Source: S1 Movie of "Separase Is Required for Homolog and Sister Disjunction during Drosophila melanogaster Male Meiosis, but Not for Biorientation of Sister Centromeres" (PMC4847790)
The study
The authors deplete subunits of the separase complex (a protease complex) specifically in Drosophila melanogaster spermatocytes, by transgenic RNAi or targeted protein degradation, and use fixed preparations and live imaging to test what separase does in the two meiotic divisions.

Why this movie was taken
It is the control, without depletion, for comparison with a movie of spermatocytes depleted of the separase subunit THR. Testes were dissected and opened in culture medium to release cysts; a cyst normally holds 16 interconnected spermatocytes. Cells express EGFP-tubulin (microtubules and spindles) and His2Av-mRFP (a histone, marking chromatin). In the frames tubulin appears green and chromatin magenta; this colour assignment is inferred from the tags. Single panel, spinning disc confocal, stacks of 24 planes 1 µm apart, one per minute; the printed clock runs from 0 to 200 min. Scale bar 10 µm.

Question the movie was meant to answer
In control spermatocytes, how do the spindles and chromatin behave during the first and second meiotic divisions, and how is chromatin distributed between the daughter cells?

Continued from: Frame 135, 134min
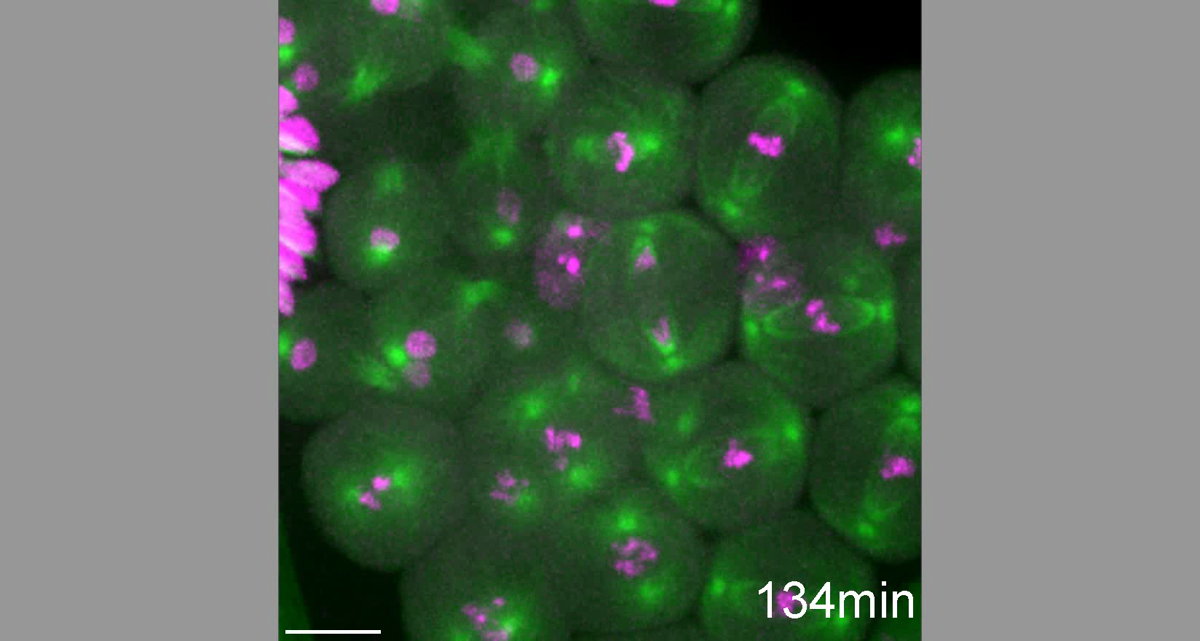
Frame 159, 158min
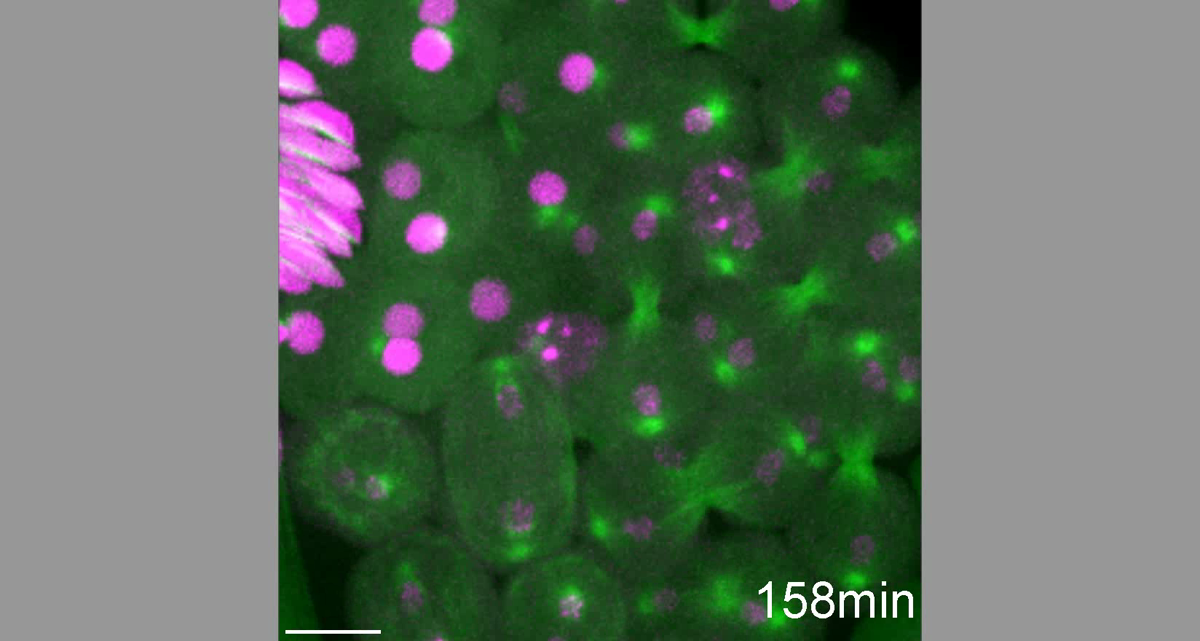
The wave of sister-chromatid separation sweeps through nearly all remaining daughters. Right-hand cells leave alignment at about 136–144 min. The lower-left group follows, with one cell aligned at 150 min, split by 152–153 min, about 24 min after it lost its nuclear pool, and carrying masses about 12 µm apart at 158 min. Both sister masses are visible in several cells, without obvious laggards or bridges, consistent with abrupt, complete removal of centromeric cohesin, presumably by separase. A third, smaller mass in that cell's outline divides separately, so it probably belongs to an overlapping daughter.

The central daughter elongates by 138 min, fills its midzone with microtubules by 142–144 min, then squeezes them into a waist by 146–148 min; its right-hand neighbours follow, as expected during cytokinesis II.

In the left-hand cells, early spermatid nuclei swell from about 3 to 4–5 µm and brighten uniformly with His2Av, probably through histone import. Their tubulin foci and midzone bundles fade as spindles disassemble. Two nuclei share an apparent outline there; overlapping sister spermatids or failed cytokinesis could explain this.

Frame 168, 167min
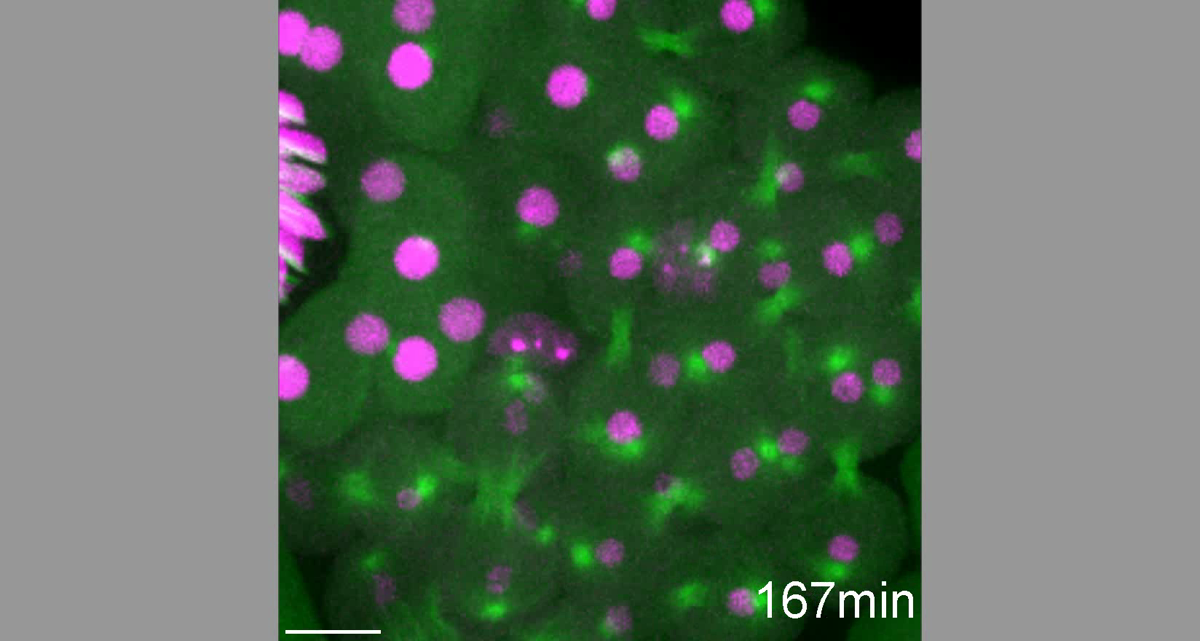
The last divisions reach cytokinesis II while most right-hand daughters leave meiosis and rebuild nuclei. In the lower-left oval cell, whose sister masses were already about 12 µm apart, a waist appears by 160–162 min. By 164–167 min, midzone microtubules converge there into a tight bundle, as expected when a contracting ring squeezes the central spindle. In its rounder left neighbour, two chromatin masses now lie about 11 µm apart; its spindle was probably steeply tilted before.

On the right, mottled chromatin becomes round, evenly labelled nuclei about 3 µm across. His2Av brightens more than the nuclei grow, fitting resealed envelopes importing histone as chromatin decondenses. Most lie beside a tubulin focus, and midzone bundles narrow or fade. Visible sister pairs look similar in size, without obvious laggards, supporting even segregation.

The touching left-hand nuclei slide from about 3.5 to 6 µm apart, so they are separate nuclei. Cytoplasmic boundaries there are hard to see, so failed cytokinesis or later merging through ring canals remains possible.

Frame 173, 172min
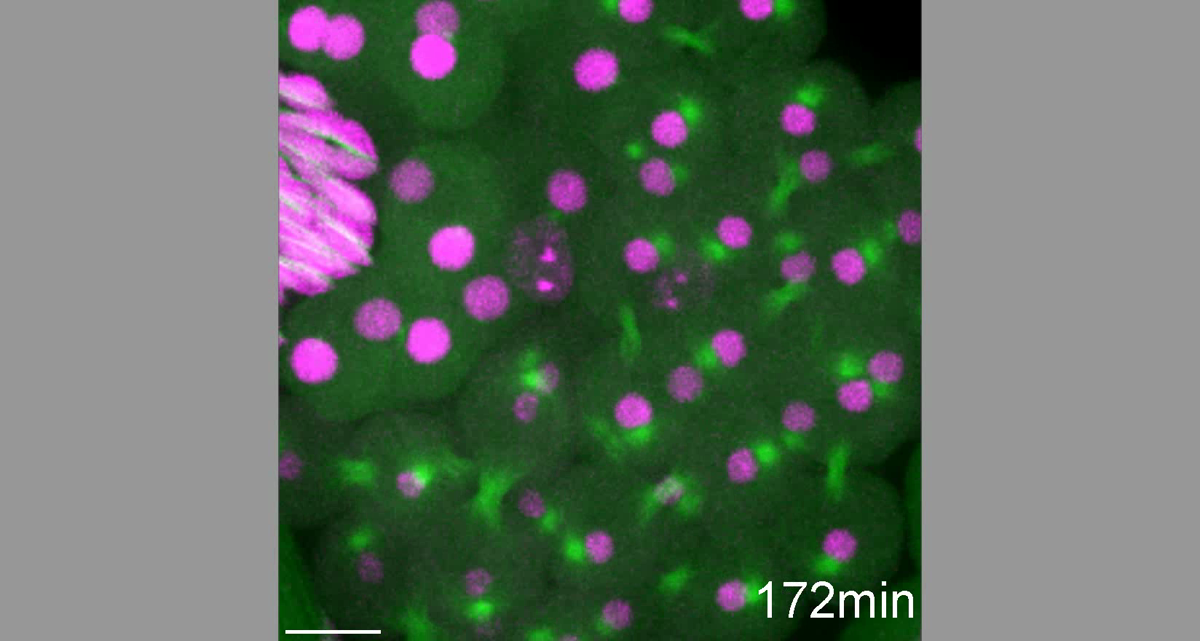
The lower-left cells now follow their neighbours out of meiosis II. In the oval cell, midzone microtubules that still fan out at 167 min draw into a compact bundle by 172 min, fitting further ring constriction, while several mottled chromatin masses nearby become small, rounder nuclei, probably as envelopes reform. On the right, hourglass-shaped midzones thin into narrow bundles as tubulin retreats from the closing furrows, and the round nuclei keep growing, from about 3.1 to 3.3 µm, as they brighten.

The older left-hand spermatid nuclei have similar diameters but differ in His2Av brightness. Depth or local reimport could explain this. Sister pairs were not followed here, so it is not evidence of unequal segregation.

The bundle at the left edge slides further in, displacing nearby spermatids by roughly 4 µm. Its parallel, tapered nuclei lie beside tubulin stripes, strengthening the elongating-spermatid identity; retained His2Av suggests that histone replacement is incomplete. A dotted nucleus reorients and moves independently between spermatids, again fitting a somatic cell.

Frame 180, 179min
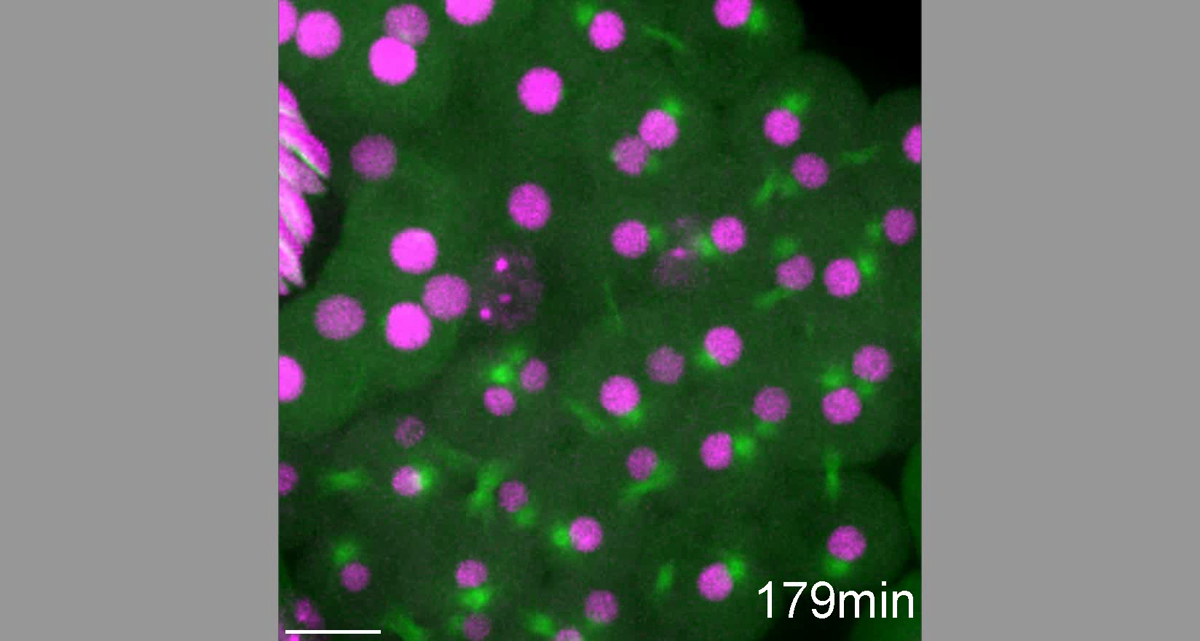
The early spermatids are rebuilding interphase nuclei and dismantling their spindles, again in the order in which they divided. On the right, round His2Av nuclei continue to enlarge, from about 3.3 to 3.6 µm, and midzone bundles that were thick at 172 min thin to faint threads as central-spindle microtubules presumably depolymerise after furrowing. The lower-left group trails: its tight midzone bundles persist, but mottled chromatin rounds up and brightens, consistent with envelopes resealing and importing histone. Tubulin foci still accompany many nuclei there and on the right, but not the older left-hand spermatids, whose nuclei stay large and evenly labelled.

Three of these older nuclei now cluster or touch in cytoplasm without clear boundaries. Overlapping cells, or cells joined through ring canals or by failed cytokinesis, remain possible.

The elongating-spermatid bundle withdraws and nearby cells shift the same way, so its earlier advance was probably passive sliding. The dotted, probably somatic, nucleus keeps turning without dividing.

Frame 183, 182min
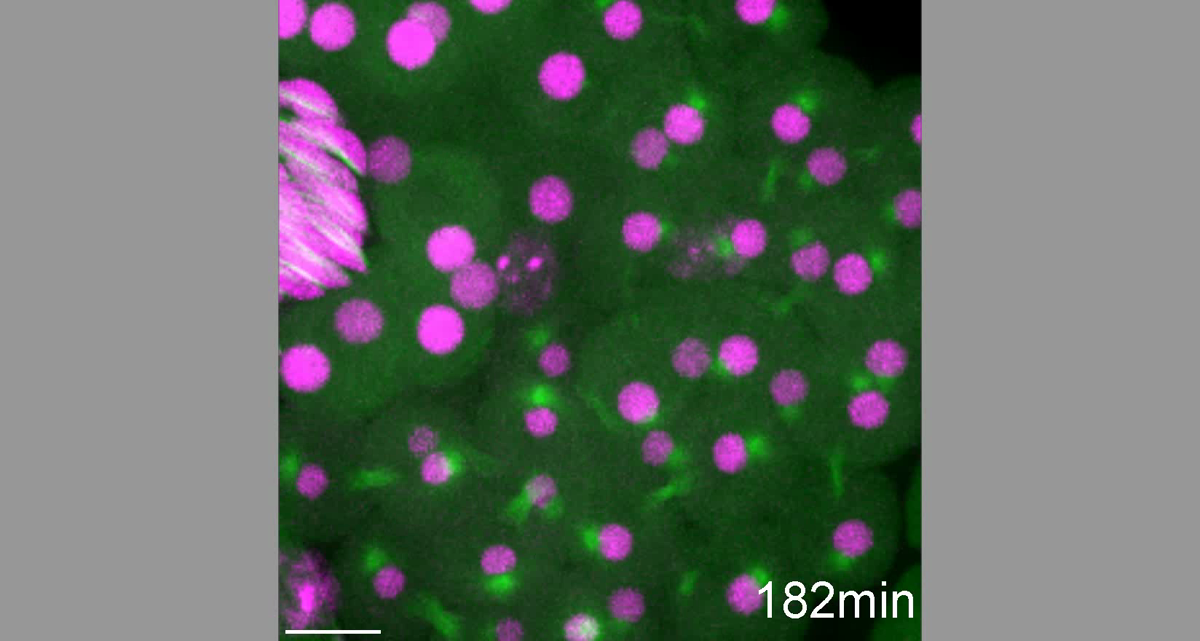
The early spermatids are in post-meiotic interphase, and little changes in three minutes. Nuclei in the right-hand group edge up by about 0.1 µm to 3.7–3.9 µm, the older left-hand ones stay near 5 µm, and the lower-left nuclei remain smallest at about 3.1–3.2 µm, as expected if each group's size reflects time since anaphase II. Midzone threads fade further on the right, and some lower-left bundles thin too, consistent with continuing central-spindle disassembly.

In the lower-left group, two nuclei whose tubulin foci lay together separate from about 4.5 to 6.5 µm, and each keeps one focus. This fits one centriole per spermatid; the nuclei may simply belong to adjacent cells, so their parting is probably movement rather than segregation.

The elongating-spermatid bundle slides back in by about 4 µm, and the adjacent spermatids shift the same way, reinforcing passive displacement. The dotted nucleus turns again beside them, and another enters at the lower-left edge, also probably somatic.

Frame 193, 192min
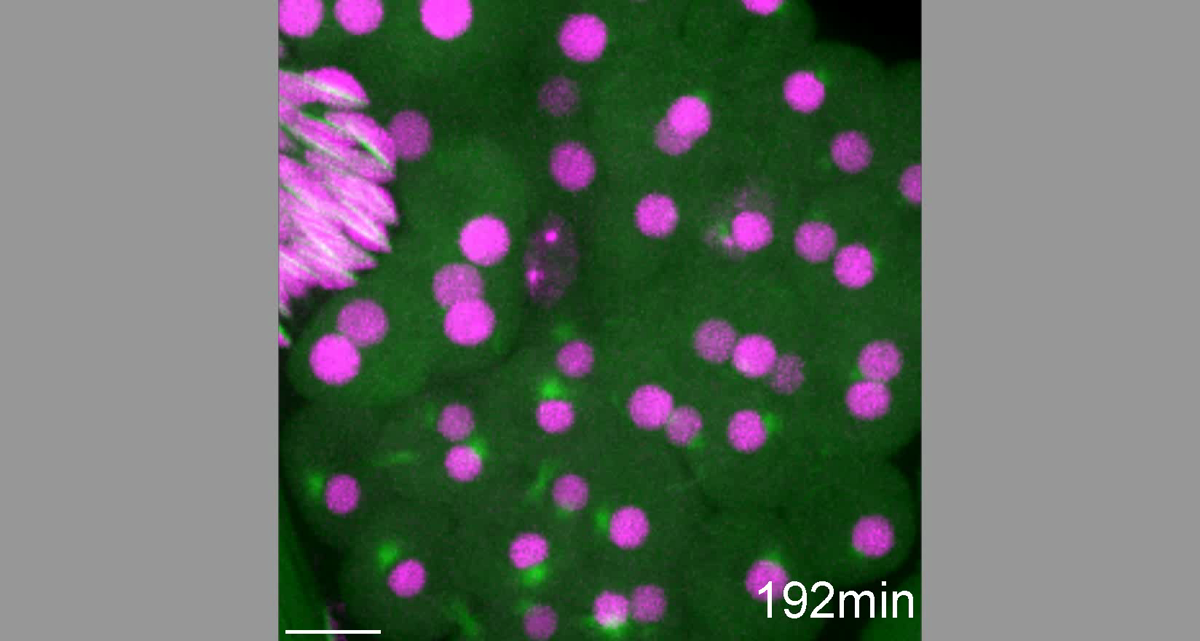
The trailing lower-left spermatids are catching up with their neighbours. Their nuclei grow from about 3.1 to 3.6 µm and brighten evenly, while the right-hand nuclei, further from anaphase II, grow slightly less, from about 3.7 to 4.1 µm. This supports the idea that size tracks time since division, as resealed envelopes import histone and chromatin decondenses. Nuclei within each group stay similar in diameter. In other work, uniform early spermatid nuclei indicate even chromosome segregation, so this fits a normal control.

On the right, midzone threads have almost vanished by 190–192 min and tubulin foci shrink to small remnants. The centrioles probably lose microtubule-nucleating material as they become basal bodies. Lower-left foci and a few short bundles persist, again a step behind.

Among the oldest spermatids, three nuclei within one apparent outline rearrange, and two nearby ones approach from about 7.5 to 5 µm. Their shifting overlap makes spermatids stacked at different depths plausible, without excluding shared cytoplasm. The dotted nucleus keeps turning without dividing.

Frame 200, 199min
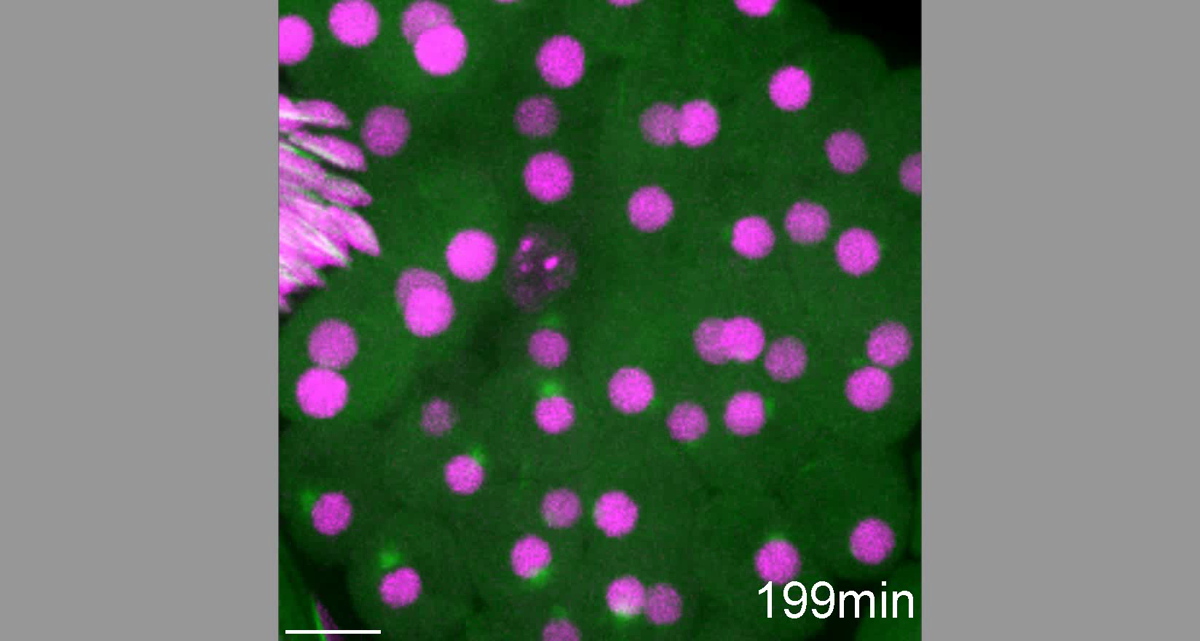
The spermatids are completing the shift from meiosis to post-meiotic interphase, with the lower-left group again last. Its remaining midzone bundles fade by about 196 min as central-spindle microtubules disassemble, and its tubulin foci shrink but persist beside several nuclei. Those nuclei grow from about 3.6 to 4 µm and the right-hand nuclei from about 4.1 to 4.4 µm, while the oldest stay near 5 µm, so the gradient by time since anaphase II remains but is narrowing.

Within each group the nuclei stay round and similar in diameter, and no micronuclei are evident. With the paired masses seen earlier, this supports even segregation through both divisions: the baseline against which THR depletion can be judged, though separase activity itself was never imaged.

Two of the oldest nuclei part by 196 min and overlap again by 198–199 min without fusing, favouring nuclei at different depths; shared cytoplasm remains unresolved. The elongating-spermatid bundle slides back out, and the dotted, probably somatic, nucleus turns to a rounder profile without dividing.

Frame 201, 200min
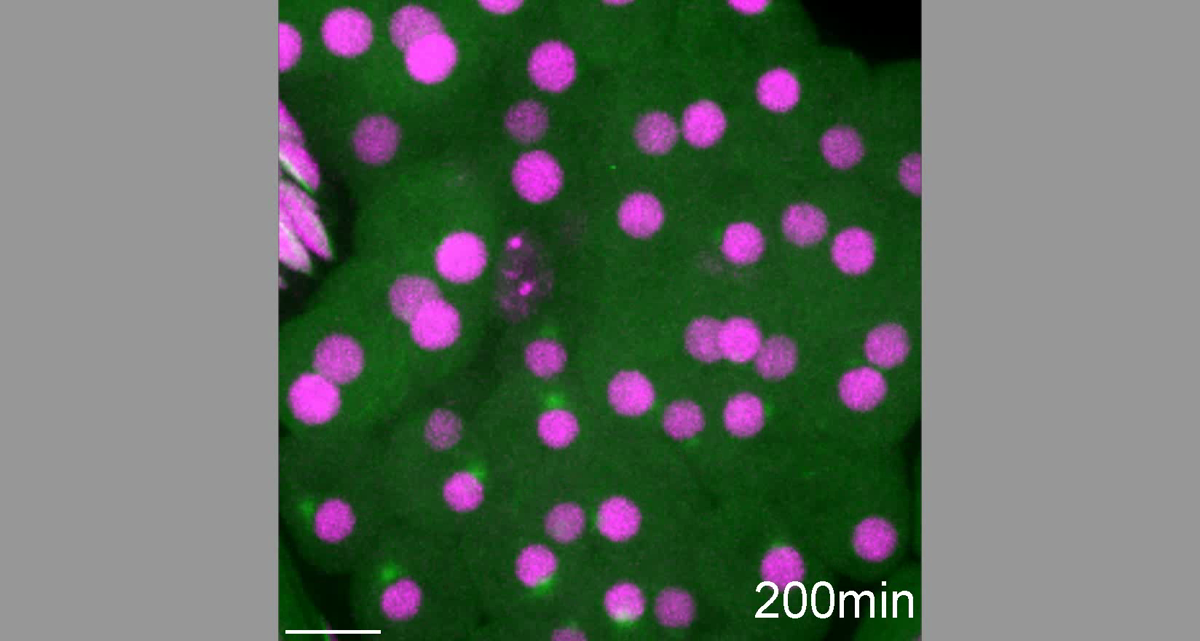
The early spermatids remain in post-meiotic interphase, with no measurable growth in one minute: the oldest nuclei are still about 5 µm across and the others about 4 to 4.5 µm, round and evenly filled with His2Av. Tubulin foci persist beside several of the youngest, lower-left nuclei, so centrosome remodelling is still unfinished there.

Several overlapping or touching nuclei ease apart. One pair in the upper right and one at the bottom go from about 4 to 5 µm between centres, and the oldest overlapping pair from about 2 to 3.5 µm. None leaves a chromatin thread between them, so these are separate nuclei shifting past each other, probably at different depths, rather than fused or unsegregated products.

The elongating-spermatid bundle retracts by about 5 µm and leaves a dark gap, while adjacent spermatids move only 1 to 1.5 µm. It therefore slides largely independently, weakly coupled to its neighbours, as expected for a separate cyst. The probably somatic nucleus narrows as it turns.

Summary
*Drosophila* spermatocytes divide twice without intervening replication, parting homologs first and sister chromatids second. At 0 min most cells were in prophase I, with a few already in prometaphase. Each cell entered division by losing its soluble nuclear His2Av pool, condensing its bivalents and aligning them between two asters. Anaphase I began at 20–21 min in one edge cell and at 31–46 min in the first well-seen cells; the last had separated chromatin by 72 min. Central spindles then narrowed to bridges.

In interkinesis, nuclei regained His2Av and centrosomes moved apart. Meiosis II entry began at about 84 min and reached the last group by 124–130 min. Sister chromatids separated from about 108 to 155 min, followed by midzone constriction. By 179–200 min spindles had disassembled and round, evenly labelled spermatid nuclei had formed and were still growing. Timing fits abrupt separase activation after each alignment, with centromeric cohesion protected until anaphase II, but neither was imaged.

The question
The movie answers this clearly for spindle and chromatin behaviour, and partly for distribution. In both divisions chromatin gathers midway along a bipolar spindle, splits into two masses within 2–3 min, and moves to opposite poles while the central spindle tightens. Meiosis I is best seen at 30–72 min; meiosis II at 104–122 min, at 133–148 min in the central daughter, and at 150–167 min. Where both daughters were visible, the masses were similar in size, without persistent laggards or bridges. Their summed His2Av signal could differ by up to about 40%, probably because one lay deeper, so exact equality is not shown. Uniform nuclei within groups at 179–200 min agree. Many partners left the field or imaged depth, and individual chromosomes cannot be identified, so small errors could be missed. Separase's requirement needs the THR-depletion comparison; in that movie, chromatin stays stretched between daughters in telophase I, unlike here.

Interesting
1. Entry order was largely kept: left-hand cells led both divisions, and the lower-left group finished last. A cytoplasmic signal could spread through ring canals, or neighbouring cysts could differ in age. I am confident of the order, not the cause. Marking cyst boundaries and ring canals, with a CDK1 sensor, would test this.

2. Although entry was staggered by almost 30 min in meiosis I and over 40 min in meiosis II, the wait from pool loss to anaphase was nearly constant: 30–33 min in eight cells of meiosis I and 22–26 min in thirteen of meiosis II. A fixed cyclin-destruction clock or a checkpoint that is satisfied on schedule could set it. In other work, loss of Mad2 shortened this wait by about 10 min in both divisions (PMC5957430), so a checkpoint contributes. Confidence in the timing is high; filming *mad2* mutants with a cyclin B reporter would separate the two.

3. Outlines between the upper and lower left-hand spermatids, distinct at 134–148 min, were lost by about 161 min, and several nuclei then seemed to share cytoplasm. Cytokinesis might regress or ring canals widen in culture, or flattened cells might overlap. Confidence is low; a membrane marker, ring-canal label and photoactivatable cytoplasmic GFP would distinguish these, compared with intact testes.

